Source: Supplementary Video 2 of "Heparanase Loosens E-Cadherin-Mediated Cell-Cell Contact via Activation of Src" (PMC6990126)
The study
The authors ask whether heparanase, an enzyme that cleaves heparan sulfate, affects contacts between epithelial tumour cells and cell migration. They use cultured human carcinoma cells that overexpress heparanase or receive it in the medium.

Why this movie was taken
It is the heparanase-treated member of a pair; Supplementary Video 1 shows T47D cells without added heparanase. T47D breast carcinoma cells (20,000 per well, 6-well plate) grew for 24 h in complete medium and were serum starved for 6 h; latent heparanase (1 µg/ml) was then added. Single panel, greyscale transmitted light (it looks like phase contrast; the paper does not say), with no fluorescent marker. One representative field. The caption gives one image every 10 min for 18 h; the file has 124 frames, more than that would give, so the exact time span is unsure. No clock or scale bar is visible.

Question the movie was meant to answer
How do T47D cells and their colonies behave over time after heparanase is added?

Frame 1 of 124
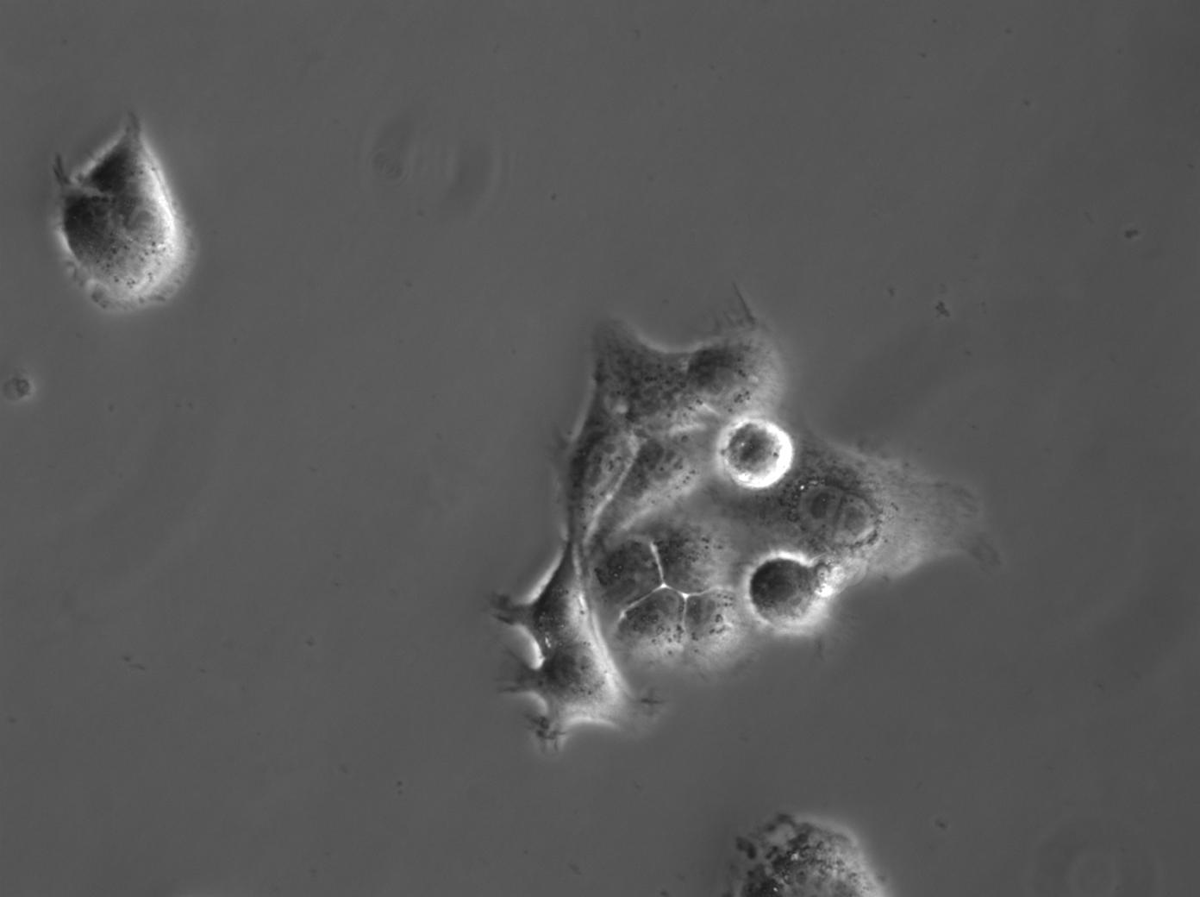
T47D cells are luminal breast carcinoma cells that keep much of their epithelial character: E-cadherin, tied through catenins to cortical actin, holds neighbours together, while integrin adhesions and actin-driven protrusions grip the dish. Heparan sulfate proteoglycans such as syndecans link the surface to matrix and growth factors. In other cells, added latent heparanase is taken up through surface heparan sulfate and activated in lysosomes, mainly by cathepsin L; it can also signal without cleaving heparan sulfate (PMC10398610). The experiment asks whether this shifts the balance from cohesion toward migration.

At the start, the cells form a cohesive island of about thirteen, with one small separate body, too compact to tell whether it is one cell or several, and another cluster at the field's edge. Four compact cells in the island meet along sharp, phase-bright borders, as expected of tight apposition, though phase contrast cannot show E-cadherin itself. The island is already uneven: elongated cells along one flank hold concave edges between spiky anchorage points, suggesting contractile tension, and on the opposite flank a cell spreads a broad, thin lamella outward. Two cells are rounded; the one with the strong halo could be in mitosis or poorly attached. This mixed state is the baseline, so protrusion alone cannot be credited to heparanase.

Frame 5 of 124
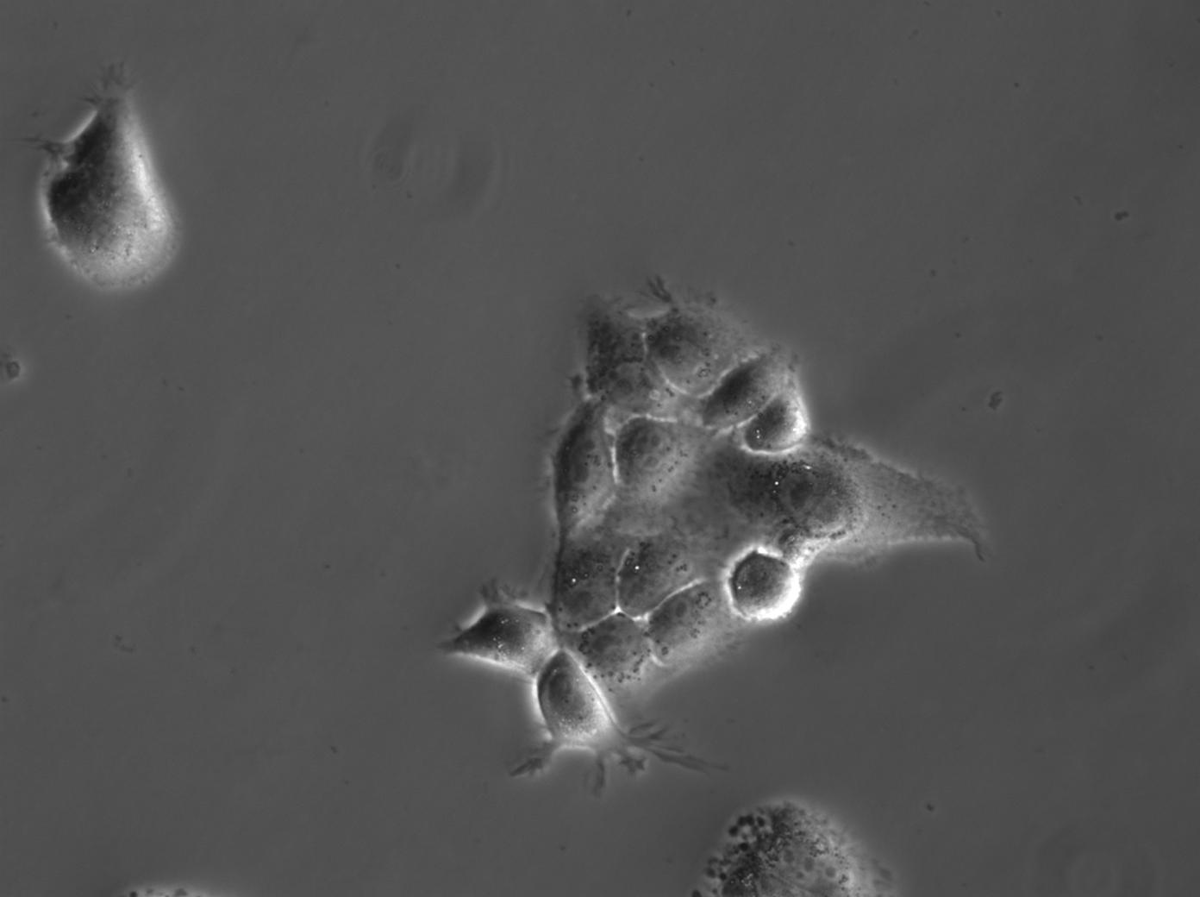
The strongly haloed cell was in mitosis, which settles the earlier uncertainty: it cleaves into two round daughters, which then flatten back among their neighbours within two further frames as they rebuild adhesions. Daughters that stay beside each other and the colony show that cohesion and re-adhesion still work. This cell had already rounded by the first frame, so its division says little about heparanase.

The two elongated cells on the spiky flank pull into separate, compact bodies that still meet the colony at a narrow junction. One tapers outward; the other keeps branching, spiky extensions gripping the dish, probably adhesive protrusions or retraction fibres under actomyosin tension. The compact four-cell group keeps its bright borders while changing shape, so its cells are remodelling rather than scattering. The second rounded cell stays round and attached, with its fate still open. The small separate body shows no clear migration beyond field drift. An early heparanase effect cannot be separated from normal motility here.

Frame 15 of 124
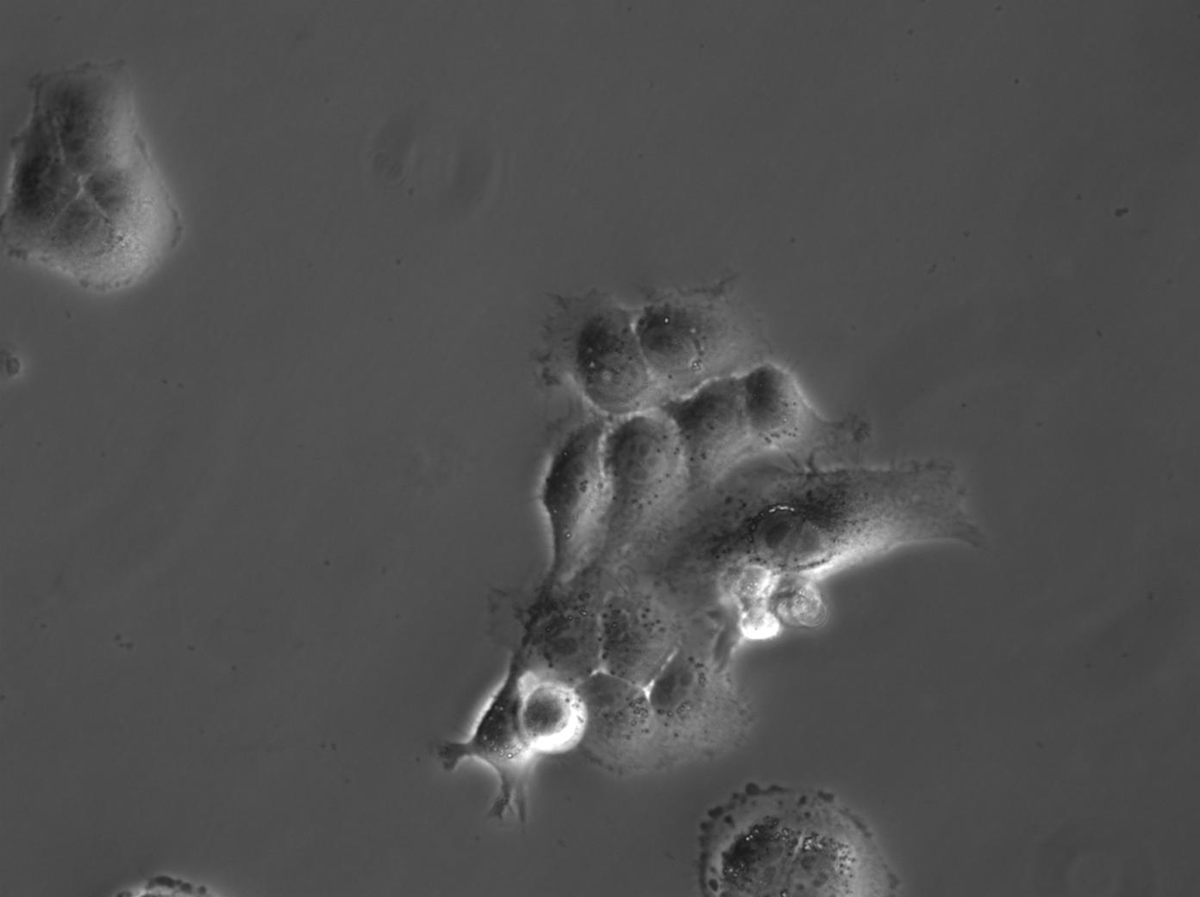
The colonies are spreading and remodelling while still cohesive. As the small separate body flattens, borders appear between about four cells, so it was a tightly compacted colony. The cluster at the field's lower edge spreads a thin margin studded with round blebs, so cortical pressure probably helps push its edge out, and the four-cell group in the main island advances a flat lamella while keeping its internal borders. Rac- and Arp2/3-driven actin growth probably powers the flat lamellae. Spreading in separate colonies could reflect a shared response to heparanase, but the untreated movie is needed to judge that.

Two cells take different paths. The cell with branching extensions withdraws them and rounds up by frame 8, probably entering mitosis, and has not yet divided. The long-rounded cell stays a smooth sphere until frame 13, then loses its outline and becomes bright lobes by frame 15. Cytokinesis with vigorous cortical blebbing and apoptosis could both look like this. The granular body beside it does not decide between them: it has lain there since frame 1, and swells into a round, ringed body between frames 10 and 15. Either outcome followed at least 13 frames of rounding that began before the movie, so it cannot be pinned on heparanase.

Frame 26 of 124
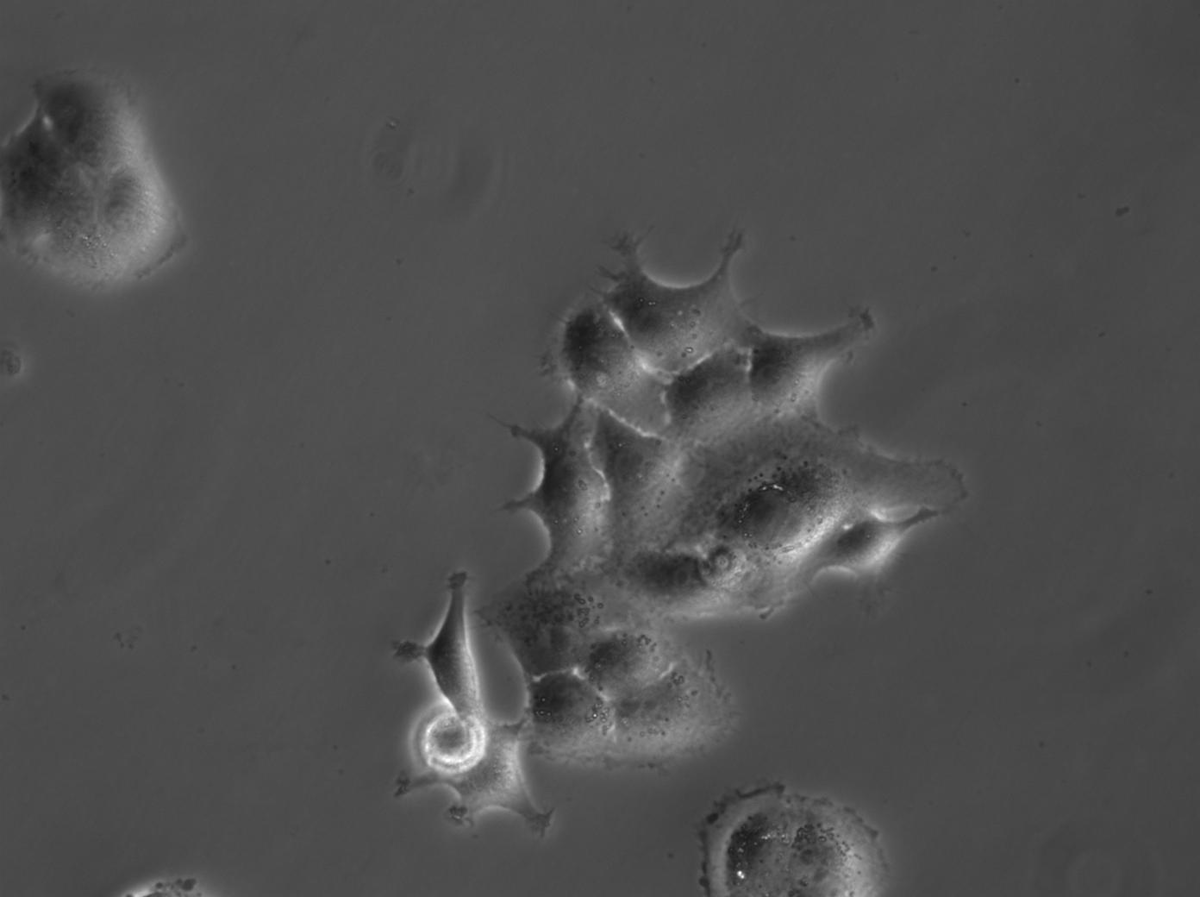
Mitotic exit is now driving the biggest rearrangements. The long-rounded cell beside the broad lamella was dividing, not dying: its lobes resolve by frame 18 into two cells that flatten over the next frames, one spreading a fan-shaped edge. It had been round since before frame 1, so this mitosis lasted at least 13 frames. Vigorous blebbing can accompany cytokinesis because cortical contractility is high. The ringed body that already lay beside it stays against the inner daughter; it is probably a shed fragment or small dead cell, not a product of this division.

The rounded cell on the spiky flank bursts into blebbing lobes at frame 16 and becomes two joined daughters by 19. Its daughters become the tapered cell and the flat, spreading one, while their spiky neighbour rounds up from frame 20, perhaps for its own mitosis. This trio keeps only a narrow contact with the colony, so respreading after division may loosen it locally.

Upper-colony cells exchange broad margins for concave edges between anchored points, suggesting actomyosin tension, yet bright internal borders persist. Cells are pulling outward without general scattering, and no heparanase effect can be isolated here.

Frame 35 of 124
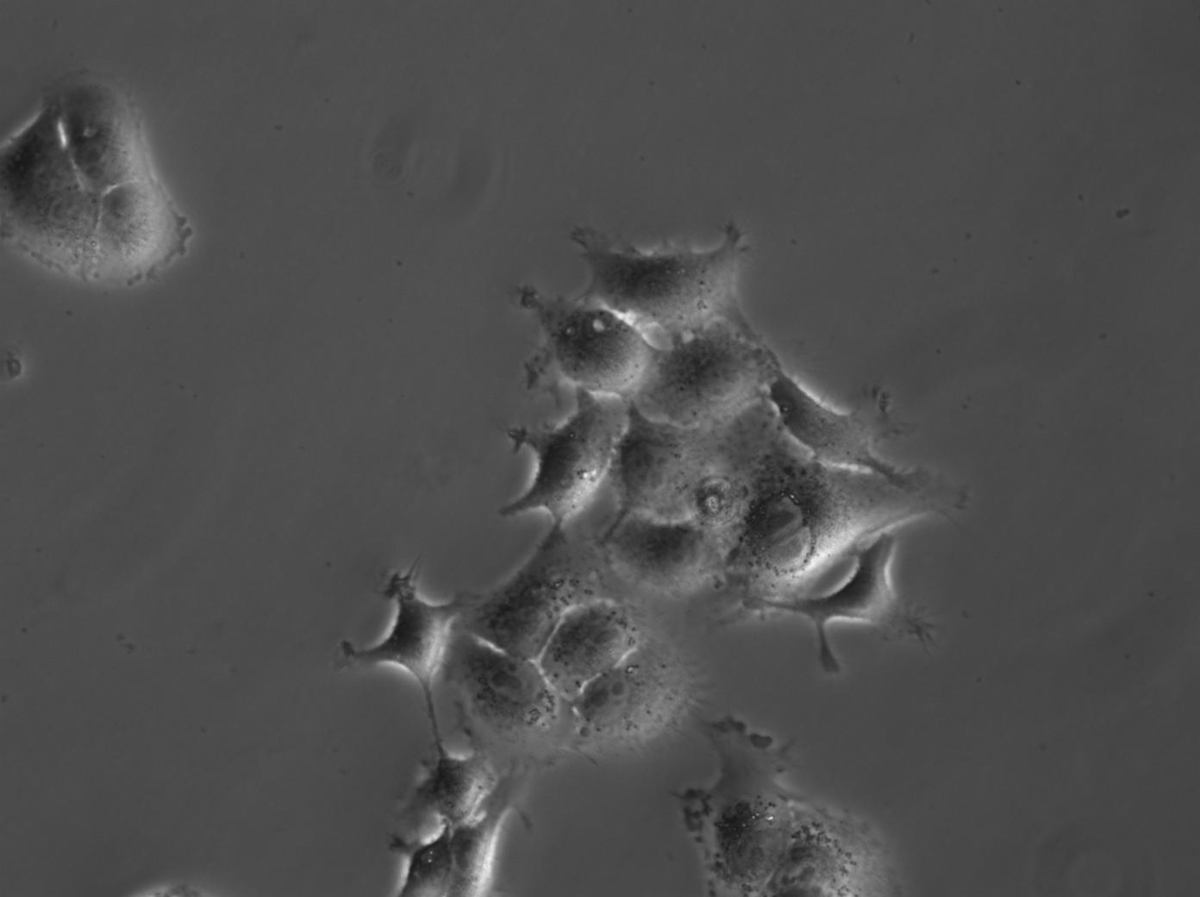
The rounded cell of the spiky-flank trio was in mitosis, as suspected: two lobes appear at frame 31, two separate cells by frame 32, and both are elongating and flattening by frame 35. Their tapered neighbour pulls away but stays tied to one daughter by a long, thin strand, probably a stretched adhesion or retraction fibre, while its new arms reach the main colony's flank. Cells here are therefore exchanging contacts rather than simply losing them.

The lower four-cell group keeps and reshapes its bright borders, and borders reappear in the upper-left colony, so apposition persists within compact groups. Cells at the edges are more mobile. The spindle-shaped cell beside the broad lamella extends several thin processes and a wider gap opens along its side, while that lamella narrows by frame 35, suggesting retraction. The lower-edge colony turns its bleb-studded margin into a broad protrusion toward the main island, where actin growth probably takes over from blebbing. This looks like peripheral loosening with an intact core, but the untreated movie must show whether heparanase contributes.

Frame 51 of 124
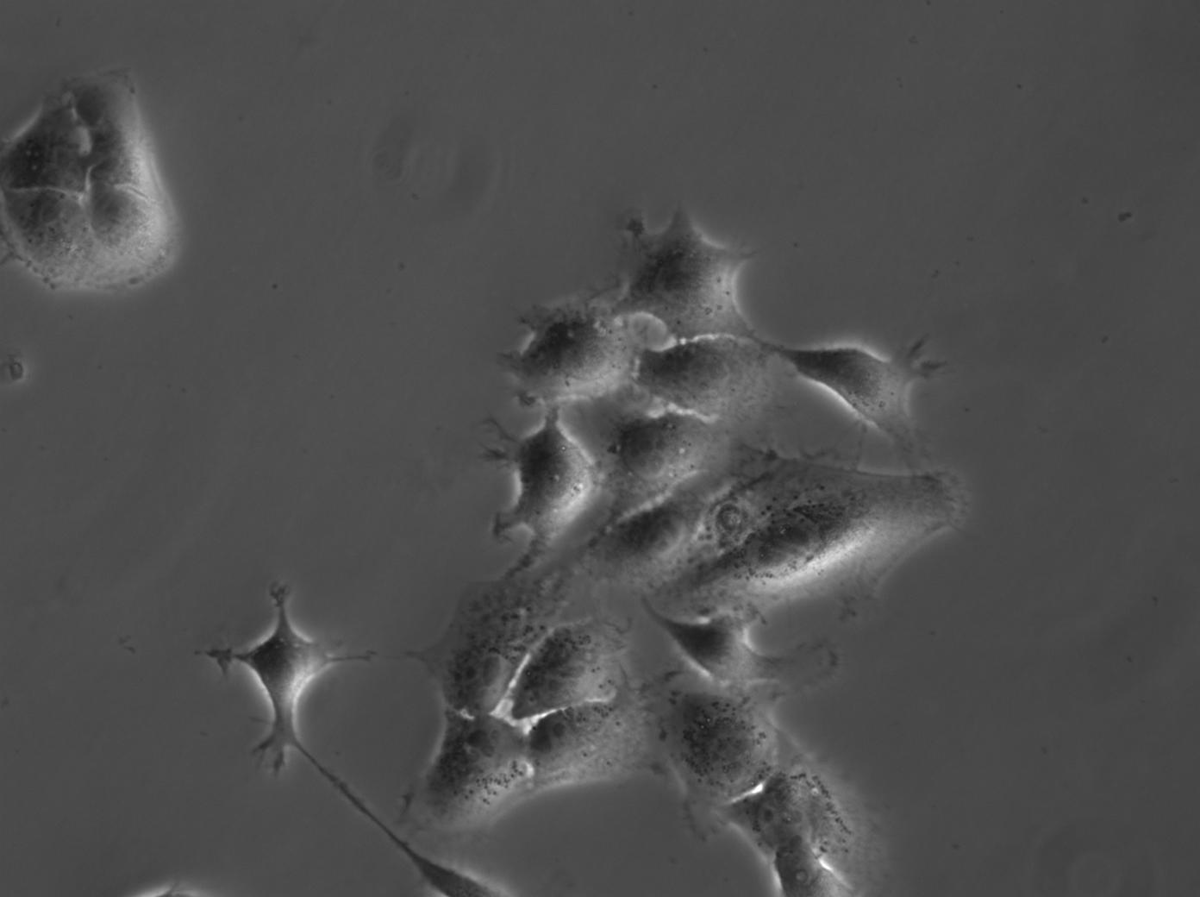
The peripheral cells are now migrating and swapping partners, while compact groups hold together. The tapered cell withdraws the arm touching the main colony's flank by frame 38 and moves outward, although hair-thin threads again span the gap to the four-cell group from about frame 48. Its strand to a daughter of the recent division lengthens without visibly breaking, as that cell moves the other way. This separation probably combines traction at the cells' spiky adhesions with a slowly releasing contact. In sparse 4T1 mammary carcinoma cells, comparable thin tethers form through E-cadherin and limit departure from the cluster (PMC5862898); whether this strand is of that kind cannot be seen here.

The spindle-shaped cell reaches toward the lower-edge colony by frame 43, then bridges it to the main island. That colony's margin surges and retracts before its cells advance beside the four-cell group, so separate colonies are meeting as others loosen. The broad lamella also withdraws and re-extends, so its narrowing at frame 35 was part of a cycle rather than lasting retraction.

The four-cell group keeps its borders, although their brighter, wider junction by frame 51 could mean small gaps or raised edges. The upper-left colony stays compact. Such uneven behaviour argues against uniform scattering, and heparanase's contribution still needs the untreated comparison.

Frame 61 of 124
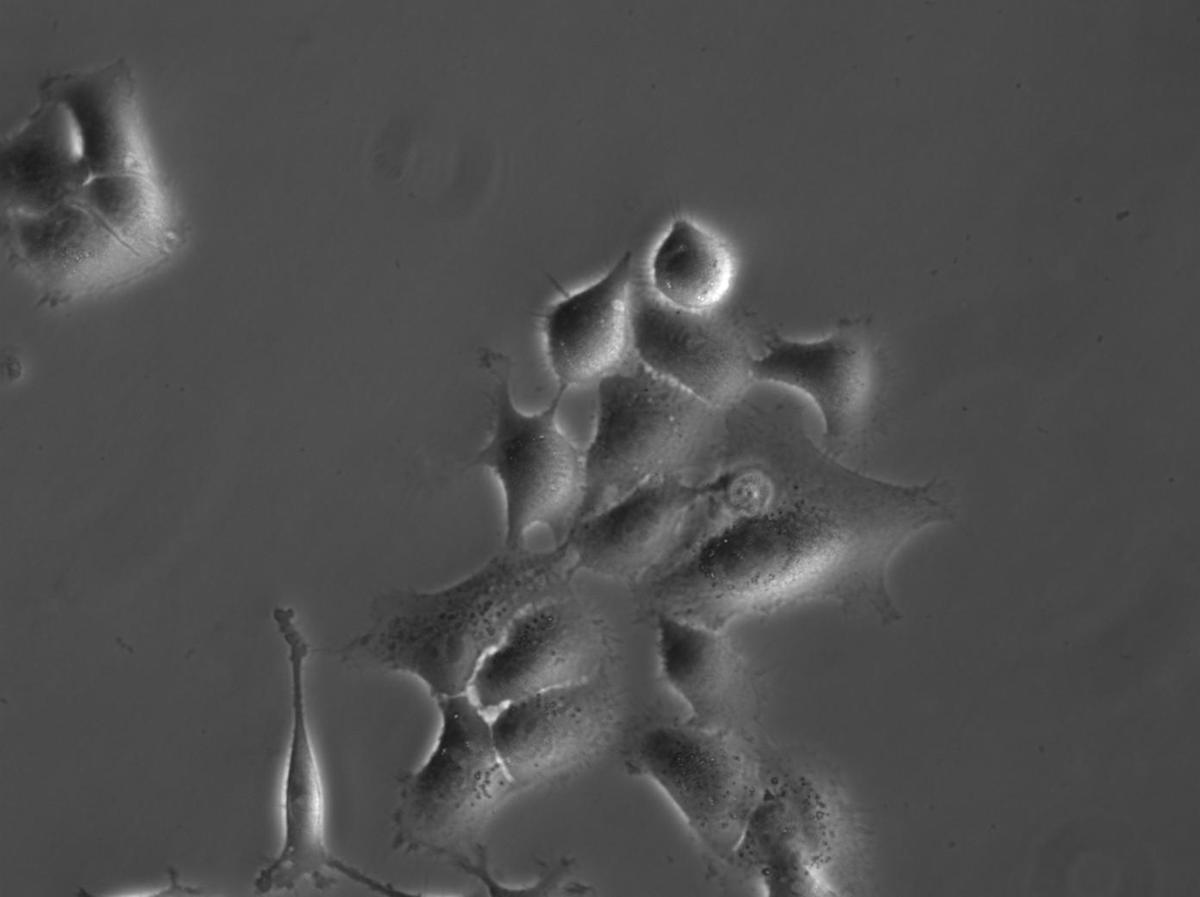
Contacts in the four-cell group are opening and resealing. Its bright seam narrows by frame 53 and widens again, in changing places, by frame 61, so the wide junction at frame 51 was probably a reversible gap rather than steady loss of adhesion. One of its cells advances a broad lamella outward while staying joined. Along the main island's flank, rounded clear spaces open beside anchored contact points, probably where contractility peels membranes apart between stronger adhesions.

The topmost cell shows the fastest change: it is spread at frame 59 and round and haloed at frame 61, probably entering mitosis, though detachment is possible. Its neighbour becomes narrow and pointed, perhaps as shared contacts are released.

The star-shaped cell of the strand-linked pair is still in touch with the main island. It repeatedly extends and retracts arms, one of which comes up to the four-cell group's margin at frames 52 and 54, and fine threads remain across the gap after each withdrawal. It then stretches into a spindle and shifts back toward its partner. The strand persists, which weakens my reading of it as a slowly releasing contact. Overall, motility and contact turnover coexist; heparanase's share remains unresolved.

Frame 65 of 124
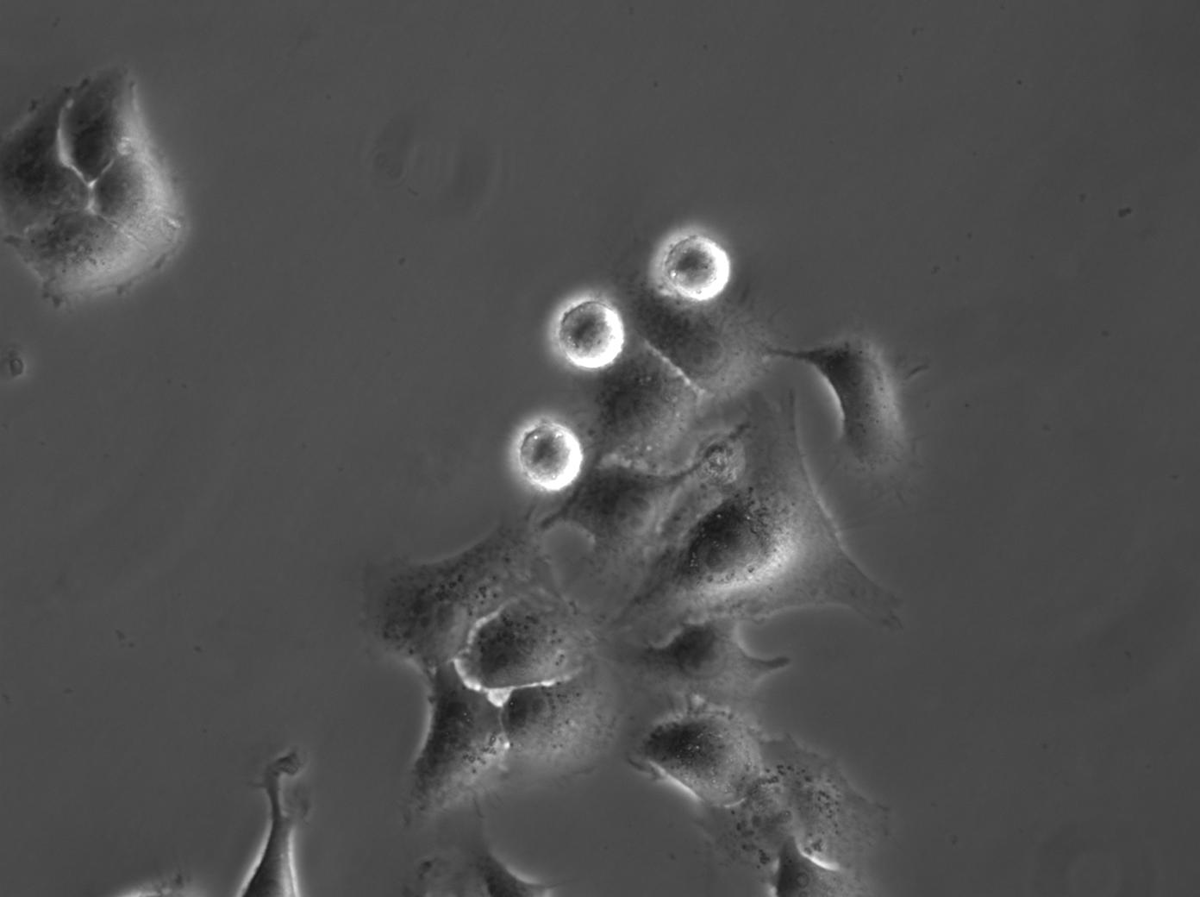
Three neighbouring cells along the upper flank are now rounded, most likely in mitosis. The topmost was already rounding; its pointed neighbour follows by frame 62, and the next cell withdraws its arms and narrows before becoming a smooth sphere by frame 65. Mitotic rounding couples adhesion disassembly with cortical tension and osmotic swelling. The narrow shape and clear spaces at frame 61 were therefore probably early rounding, rather than simply contact release. A thin strand joins the second and third cells at frame 64 and is no longer visible at 65. None has divided, so detachment remains possible, though blebbing or fragmentation is absent. Shared lineage could explain the timing; heparanase cannot be credited.

Beside them, the broad lamella draws in to a taut edge, and the outlying cell bends into a crescent held to the island by one narrow process. The star-shaped cell swings an arm toward the four-cell group at frame 63, then withdraws it and moves partly out of view, taking the fate of its strand with it. The four-cell group stays joined.

